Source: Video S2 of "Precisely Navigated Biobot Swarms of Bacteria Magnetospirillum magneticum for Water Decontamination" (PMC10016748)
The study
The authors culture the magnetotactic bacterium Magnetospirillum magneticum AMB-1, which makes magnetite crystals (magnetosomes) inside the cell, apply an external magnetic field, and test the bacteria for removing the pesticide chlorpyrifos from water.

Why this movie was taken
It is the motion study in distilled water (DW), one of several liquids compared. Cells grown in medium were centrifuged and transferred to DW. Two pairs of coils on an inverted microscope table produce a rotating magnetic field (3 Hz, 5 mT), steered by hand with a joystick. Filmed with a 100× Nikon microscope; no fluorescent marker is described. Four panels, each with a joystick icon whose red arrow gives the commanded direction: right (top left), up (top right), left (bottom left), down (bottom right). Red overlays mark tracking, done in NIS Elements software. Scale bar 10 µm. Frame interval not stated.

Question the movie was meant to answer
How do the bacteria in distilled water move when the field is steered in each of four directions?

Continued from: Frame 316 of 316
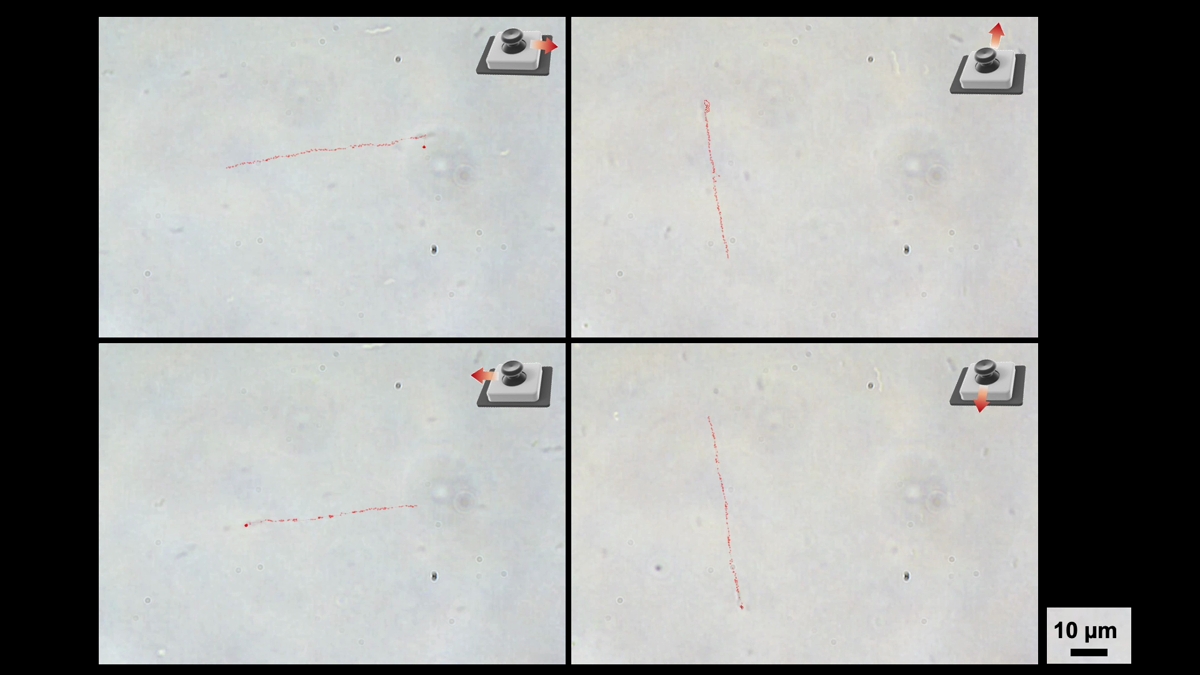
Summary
*Magnetospirillum magneticum* AMB-1 carries magnetite crystals that, from other work, form a chain acting as a compass needle. An external field turns the cell, and thrust can come from its flagella or, in a rotating field, from the body rolling near a surface. Only frame numbers give time here.

At frame 152 the tracked cells already lie near their commanded axes. By frame 167 all four are travelling the commanded way, and so are many untracked, often out-of-focus cells in every panel. They keep going without a visible reversal until each recording ends. Outlines shrink, bend and regrow repeatedly, probably because the spiral body rolls or tilts through focus while the cell moves on. The panels then hold a last frame, the leftward from about 288, the upward from 306 and the downward from 311; at 315 the tracker loses the rightward cell. Leading ends move roughly 40–55 µm, with no sign of osmotic failure over this stretch.

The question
In distilled water, the tracked bacteria move lengthwise in nearly straight paths along each commanded direction: about 55 µm right, 40 µm up, 44 µm left and 50 µm down, leaning 7–10° counterclockwise. Frames 152, 192, 225 and 275 show the steady progress; frame 316 shows the full paths. Roughly ten to twenty untracked paths per panel run the same way with the same lean, at about 0.05–0.6 µm per frame, against 0.26–0.34 for the tracked cells.

The movie answers partly. Direction is clear for the tracked cells and for most free cells around them. One cell may have been filmed successively, since tethered bodies recur at the same places in all panels. Without a frame interval, speed is unknown. Without field-off or non-motile controls, flagellar and field-driven thrust cannot be separated. Path lengths also should not be ranked by direction, because the recordings end at different times.

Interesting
First, cells steered by one field differ several-fold in pace. Some slow cells end the upward recording where equally slow ones start the downward one, probably the same cells retracing their path. This leans toward flagellar thrust, but size or distance from the glass could also set the pace. In growth medium under a constant field, AMB-1 swam both ways along the field lines (PMC11293504), so nearly uniform travel with the command is also notable and could point to field-driven motion or a shared swimming polarity. Killed or flagellum-less cells in the same field would test it.

Second, a few bodies ignore the command. One in the rightward panel travels about 40 µm leftward on a curving course, and one in the downward panel moves in an arc. Flow or steering would not produce these, so they are probably flagellar swimmers with few magnetosomes, or another microbe. Electron microscopy of sorted cells would test this.

Third, one wavy body, about 6–6.5 µm long, lies horizontally under right and left commands and vertically under up and down, yet drifts less than 4 µm. It is probably a tethered cell that feels magnetic torque. The shared lean of all paths is best explained by a coil–camera offset, because out-of-focus cells, and cells in this study's growth-medium recordings, lean the same way.

